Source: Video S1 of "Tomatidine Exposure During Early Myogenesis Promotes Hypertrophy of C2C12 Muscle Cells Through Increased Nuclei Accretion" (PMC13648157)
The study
The authors grow mouse C2C12 myoblasts and add tomatidine, a small molecule from unripe tomatoes (10 µM), or the vehicle DMSO, during proliferation or differentiation, and assess growth, fusion and size of the muscle cells.

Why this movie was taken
It is the vehicle control of a pair of live recordings; the other shows tomatidine-treated cells. Near-confluent myoblasts were switched to low-serum differentiation medium (2% horse serum) with DMSO on day 0, the medium was refreshed on day 2, and filming covered day 2 to day 4. Single panel, label-free brightfield, no fluorescent markers, 10× objective, 37 °C, 5% CO2. One image per hour across 45 h (46 frames; the methods give 46 h). No clock, label or scale bar is visible in the frames supplied; the treatment is taken from the caption supplied with the file.

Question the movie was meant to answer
How do differentiating muscle cells in vehicle medium change in shape, position and contact with their neighbours between day 2 and day 4?

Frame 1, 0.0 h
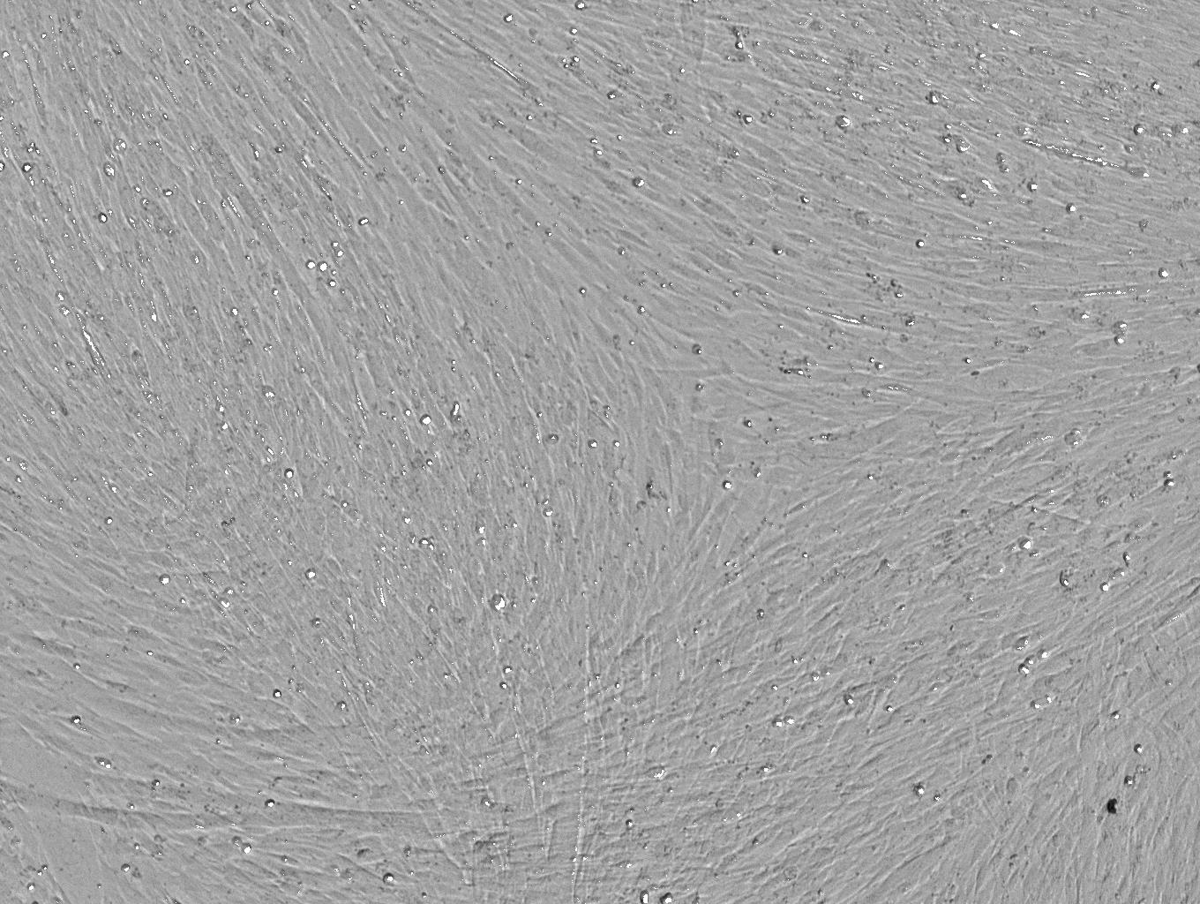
These are C2C12 myoblasts, mononucleated muscle precursors two days into low serum. Losing mitogens is known to let such cells leave the cell cycle, with MyoD and myogenin switching on muscle genes. Committed cells then elongate, adhere side by side through cadherins, and fuse using the membrane proteins Myomaker and Myomerger, building multinucleated myotubes that later assemble sarcomeres. Here only vehicle is present, so the recording should show how far shape, position and contact change without tomatidine.

At this point the myoblasts form an almost continuous sheet of thin, spindle-shaped cells lying parallel to their neighbours, with only a small sparse patch near the lower left corner. Crowded elongated cells align by contact, and local order has spread into broad domains. Three of these meet near the centre, where their directions cannot be reconciled and alignment breaks down. Near the bottom, long thin processes cross the cells beneath, suggesting overlapping layers.

Small, round, refractile bodies dot the sheet, probably dying or loosely attached cells and their remains, since serum withdrawal kills some myoblasts; a few could be mitotic. No broad, unmistakable myotube stands out. Some long, bright-edged strands may be early ones, but without membrane or nuclear labels fusion cannot be judged.

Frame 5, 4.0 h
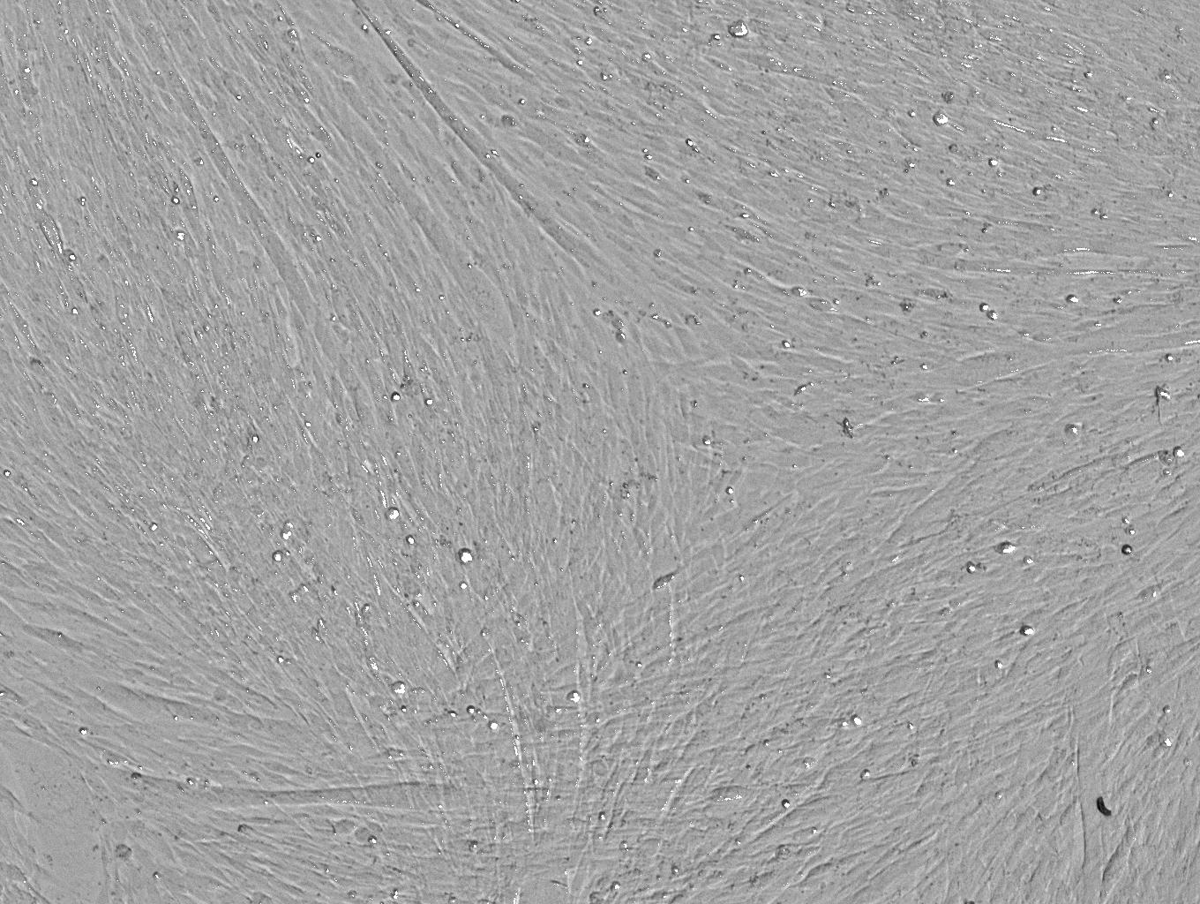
Some of the muscle cells are becoming long, smooth-edged strands, the shape expected of early myotubes, while the sheet around them keeps its order. The clearest lies between the upper-left and upper-right domains. Its pale edges can already be traced far toward the centre at 1 to 2 h; a dark, thick stretch then spreads inward from the top edge and by 4 h covers most of that length. Sharpening along an outline that was already there fits a long cell thickening and rising above the sheet better than a tip growing inward. Sliding, or aligned cells joining end to end, could still contribute; without nuclei or membranes visible, fusion remains unproven. A paler, broad strand lies to its left, and the one beside the sparse patch, faintly present at the start, is now sharper.

The three domains still meet near the centre, so order persists while individual cells shift. The small round bodies change position between hours, as loosely held cells or debris would.

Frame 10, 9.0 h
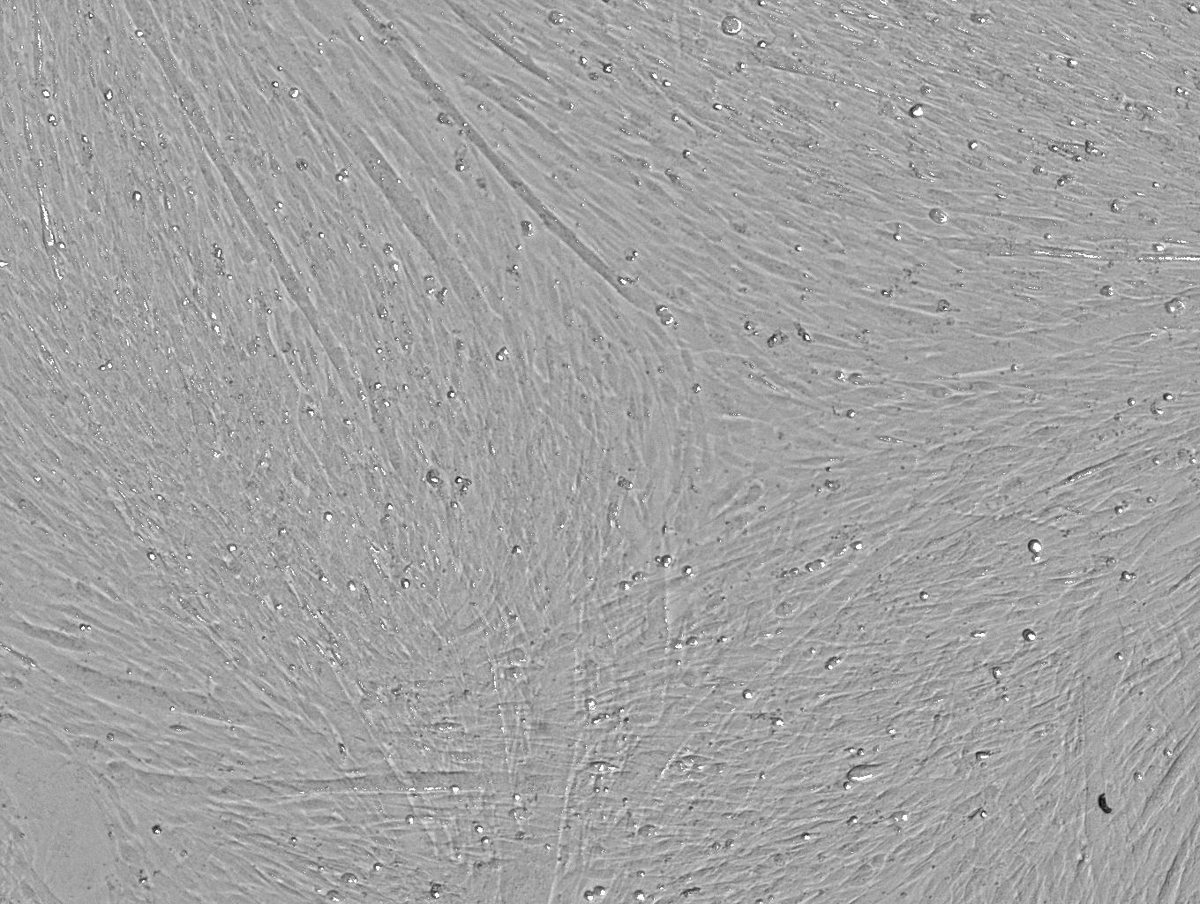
The upper-left domain is now producing several myotube-like strands side by side, so this looks like a shared differentiation step rather than one unusual cell. The strand at its border with the upper-right domain stays close to its 4 h reach until about 7 h, then extends modestly toward the central junction. To its left, the pale strand becomes a sharper, longer band by 7 to 9 h, and a third, broad strand emerges between the two. All follow the surrounding spindles, which fits aligned myocytes elongating and joining end to end; in C2C12 cultures, early fusion events are known to be followed by recruitment of more myocytes. Sliding, or cells thickening above the sheet, could give similar outlines.

The strand beside the sparse patch has lost contrast, so its earlier sharpening may have reflected height or focus rather than growth. The three-domain junction persists, and the patch stays largely open, so neighbours have not filled it.

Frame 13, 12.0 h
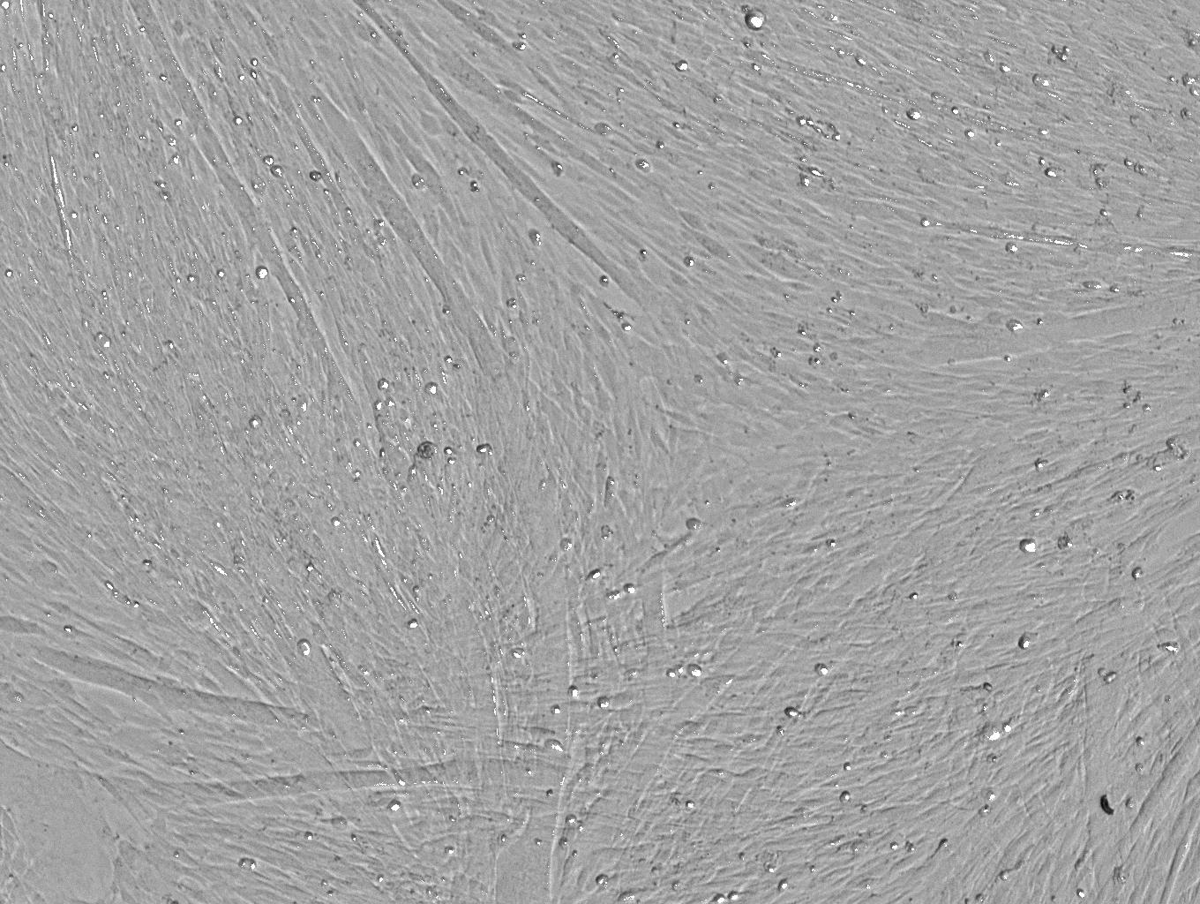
Myotube-like growth is no longer confined to the upper-left domain. In the lower-right corner, a long oblique strand becomes distinct between about 7 and 11 h, along the local cell axis. Beside the sparse patch, two broad, smooth-edged strands sharpen between 10 and 12 h; the upper one is now a continuous band several spindles wide, and the lower one bows gently toward the bottom centre. Their return makes the contrast loss at 9 h look temporary, although focus or height may still exaggerate the change.

In the upper-left domain the middle strand widens and extends toward the junction, while the one at the border barely lengthens. Growth is therefore uneven, perhaps because each strand depends on finding fusion-ready partners at its tip or sides. Widening would fit lateral fusion, but a single thickening or spreading cell could look similar.

Below the junction, steep processes still cross flatter-lying cells, supporting overlapping layers. Such crossing probably limits the side-by-side contact that favours fusion, and no broad strand has formed at the junction itself. The patch remains mostly open.

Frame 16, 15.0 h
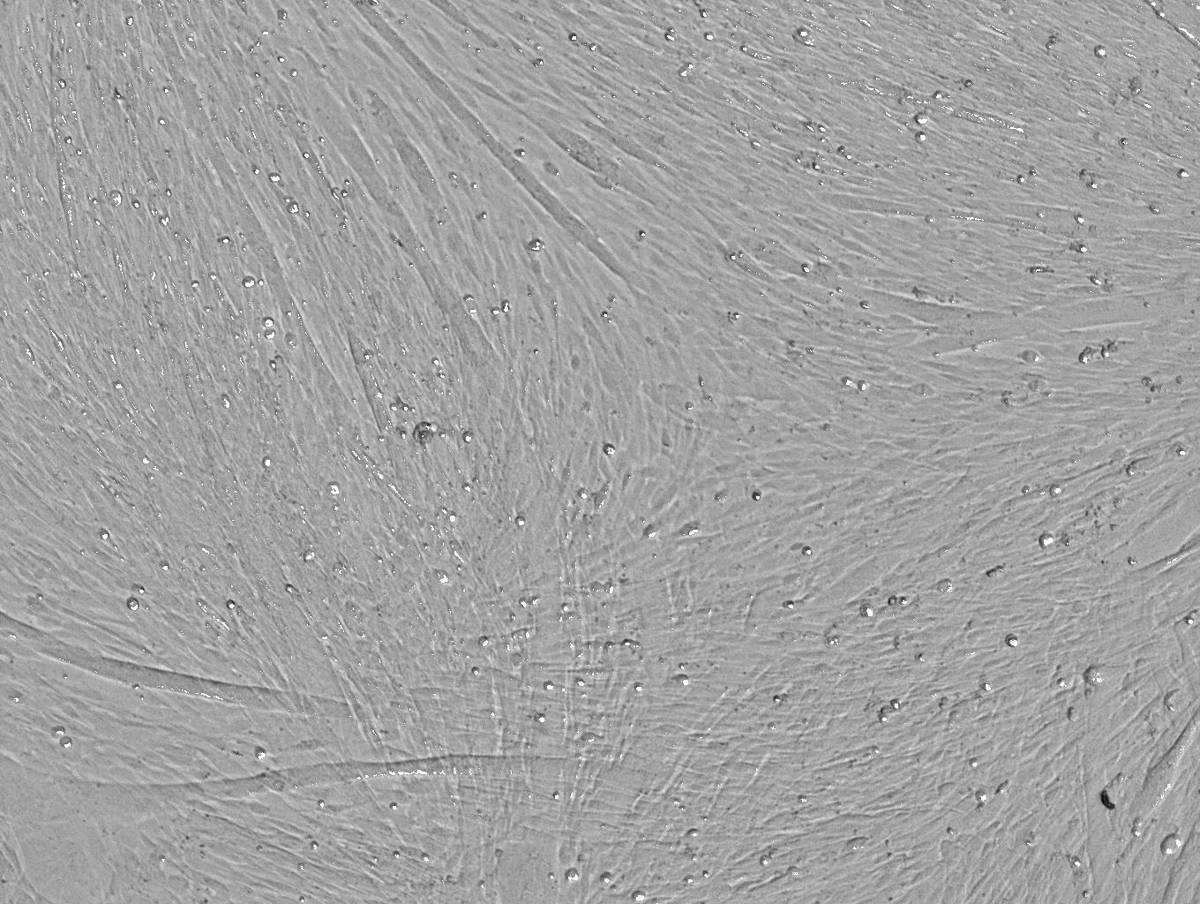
The strands near the sparse patch are consolidating into cylindrical, myotube-like bodies. Both gain sharp, continuous edges, one side strongly refracting, over 13 to 15 h, as expected if they round up and thicken above the sheet. The upper one may also be gaining length by joining: a separate stub at the field edge lies beside its end until 14 h, and by 15 h the two form one unbroken outline. That would suit end-to-end fusion, but overlap or close adhesion would look alike.

In the upper-left domain, the border strand's tip has stalled, while the leftmost strand sharpens farther toward the junction. Beyond the border strand, a short, broad body travels along the local axis toward the centre, so aligned cells still migrate, which could deliver partners to growing strands.

The lower strand runs among the steep processes, so crossing does not exclude a strand, contrary to my 12 h emphasis. The patch stays thinly populated.

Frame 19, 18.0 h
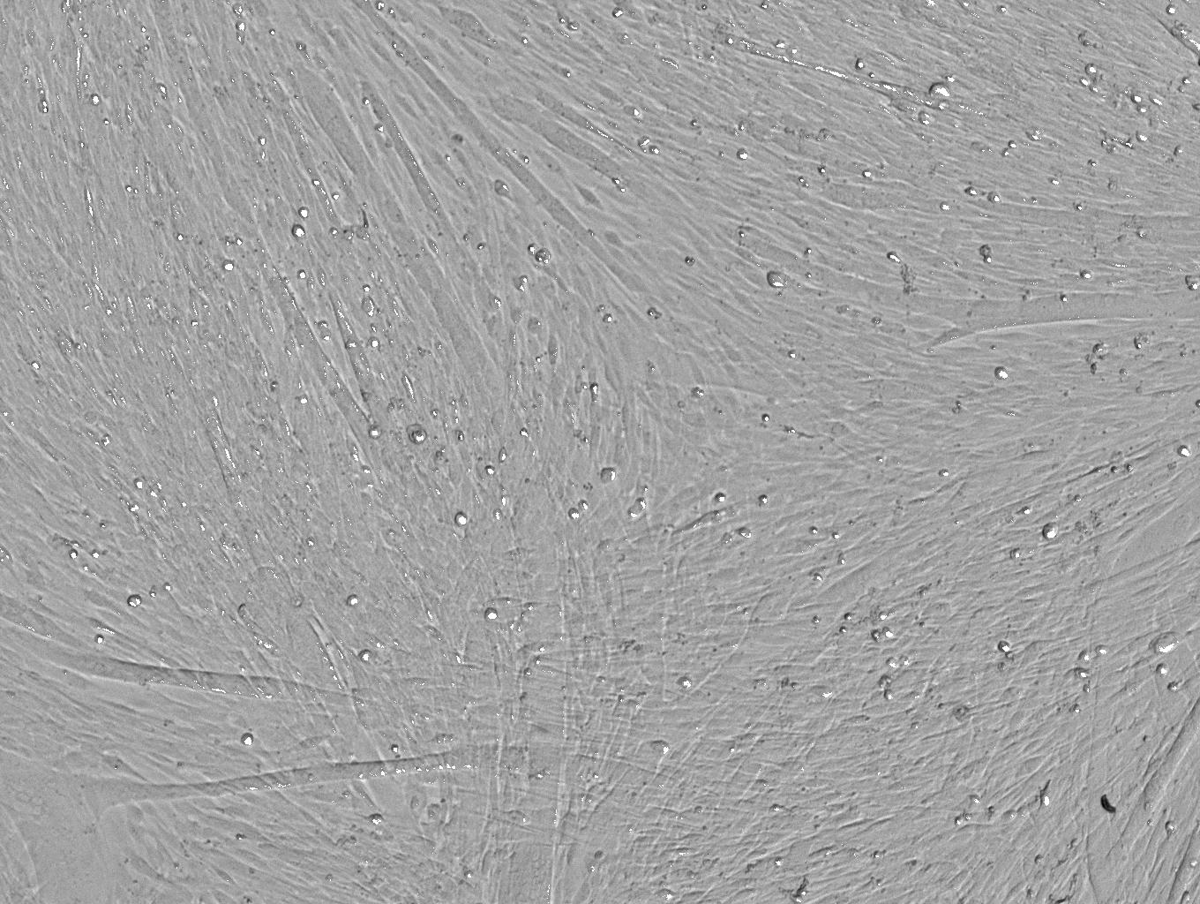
Differentiation is now adding a myotube-like cell in the upper-right domain. There, patchy pale outlines near the right edge resolve by 18 h into one broad, smooth-edged band that tapers to a point facing the junction. This fits elongating myocytes merging or one cell spreading in from outside the field; its late sharpening may partly reflect thickening.

Older strands are remodelling rather than simply lengthening. The border strand's distal end fades, and the lower strand beside the sparse patch loses definition at its inner end while its outer end becomes a sharply bounded foot at the patch. Tips may be flattening, or being pulled back by actomyosin tension, but focus could also contribute. The short body beyond the border strand stops advancing and becomes a longer band, so it may itself be elongating.

The stub beside the upper strand again looks separate, weakening my 15 h suggestion of end-to-end joining in favour of overlap.

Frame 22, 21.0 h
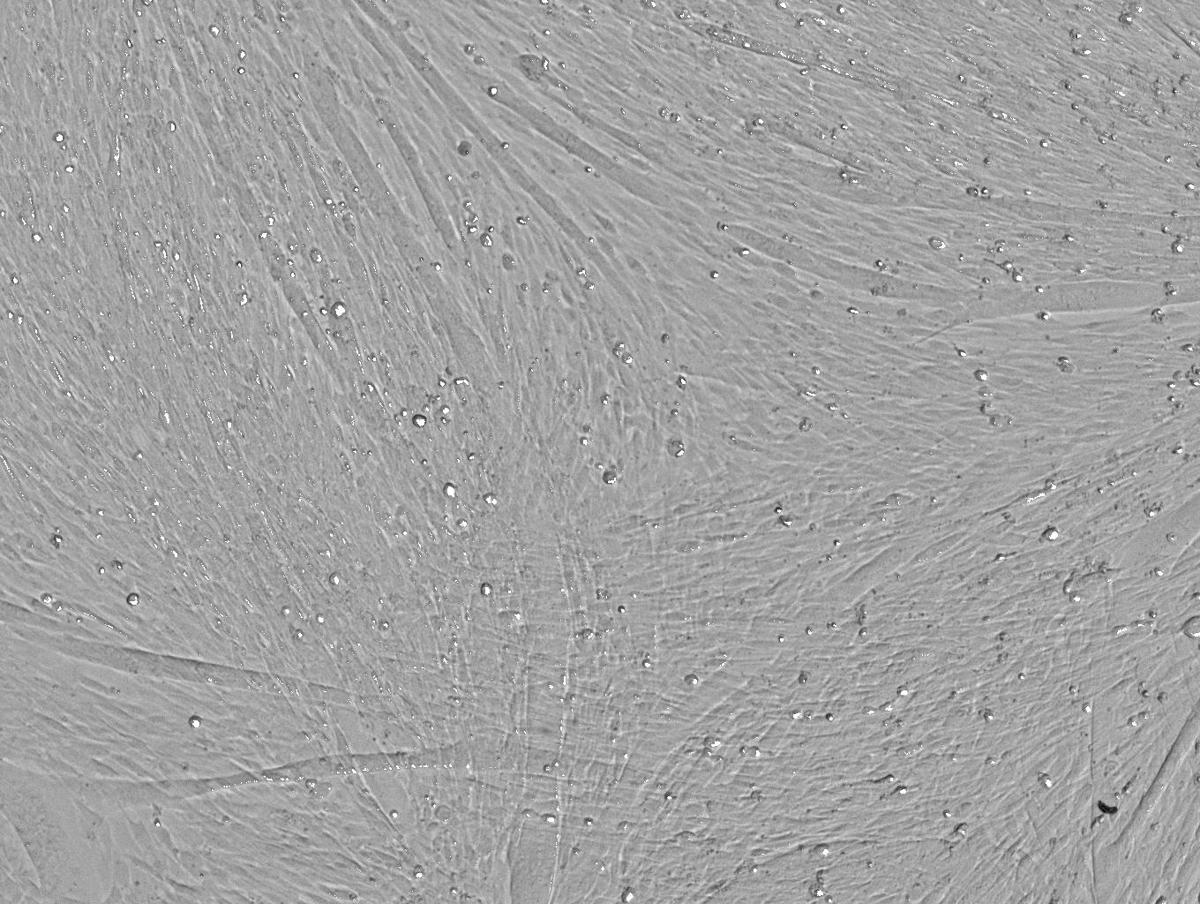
Myotube-like cells in the upper-right domain are now meeting tip to side. A second strand, barely distinct at 18 h, resolves by 20 to 21 h along the local spindle axis and runs into the pointed end of the broad band near the right edge. This contact is where fusion would be expected, but the two may only adhere or overlap. The band's original point persists as a thin side spur, so it is not simply advancing toward the junction.

Beyond the border strand, the formerly short body has become a long, smooth-edged band, supporting my 18 h suggestion of elongation. A granular, broad cell moves down toward its upper end hour by hour, a possible fusion partner that has not visibly merged. In the lower-right domain, a pale spindle-shaped band also sharpens, adding to the strand already established in the corner, so differentiation probably spans all three domains.

The lower strand's foot beside the sparse patch loses its sharp edge, perhaps spreading flatter, while the patch itself stays mostly open.

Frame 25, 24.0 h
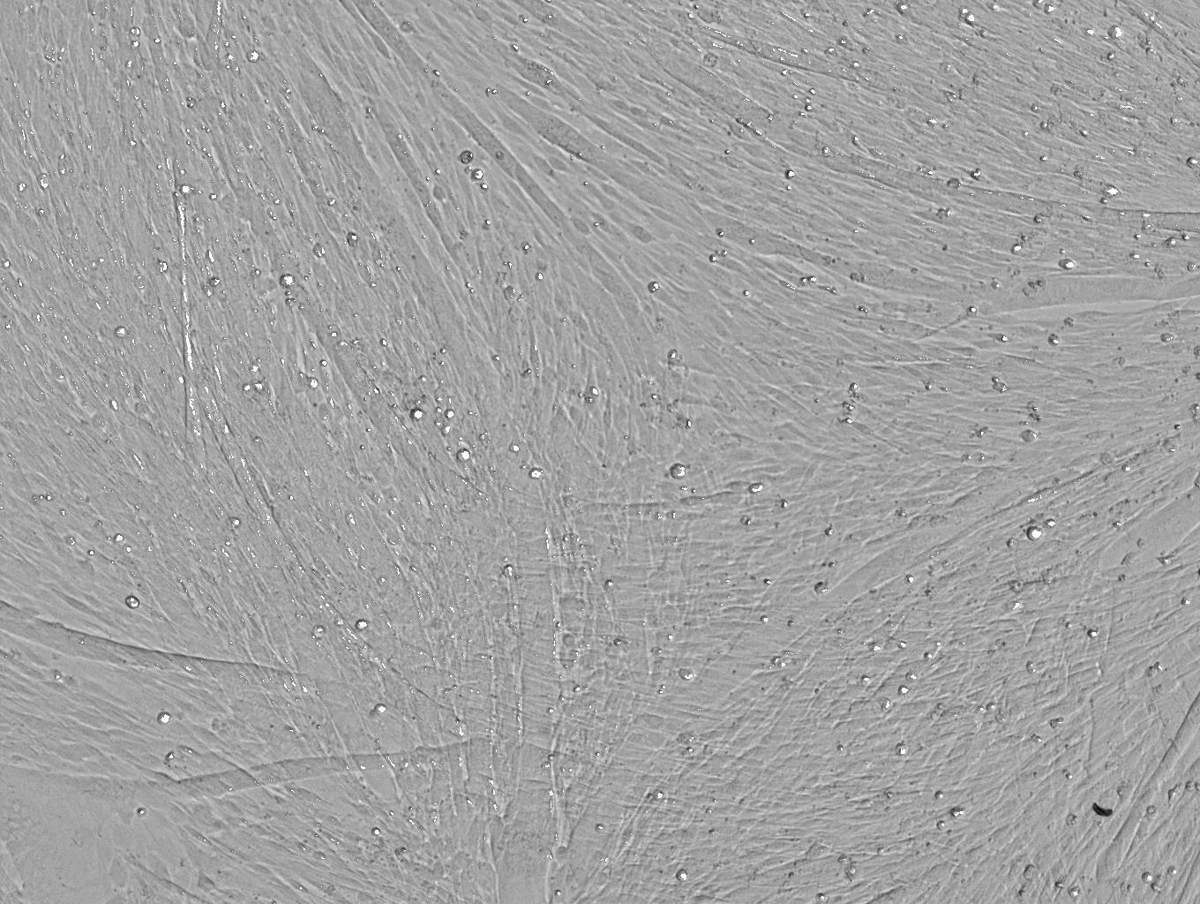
The far-left part of the upper-left domain, until now mostly spindles, is producing a long, narrow strand of its own. It begins as a faint line at 22 h, darkens at 23 h and is strongly refracting along its length by 24 h, with a thinner line nearby reaching toward the junction. Appearing along its whole length rather than advancing from a tip fits an elongated cell or bundle thickening, or tightening under actomyosin tension, and rising above the sheet; focus may exaggerate it. It need not be a fused myotube.

The tip-to-side contact near the right edge holds, but the two outlines never clearly become one and the side spur remains, so adhesion or overlap is still as likely as fusion. The granular cell stalls and narrows near the band beyond the border strand without visibly merging, while that band loses its smooth outline.

Beside the sparse patch, the upper strand's inner end is visible over a shorter length, suggesting retraction or flattening.

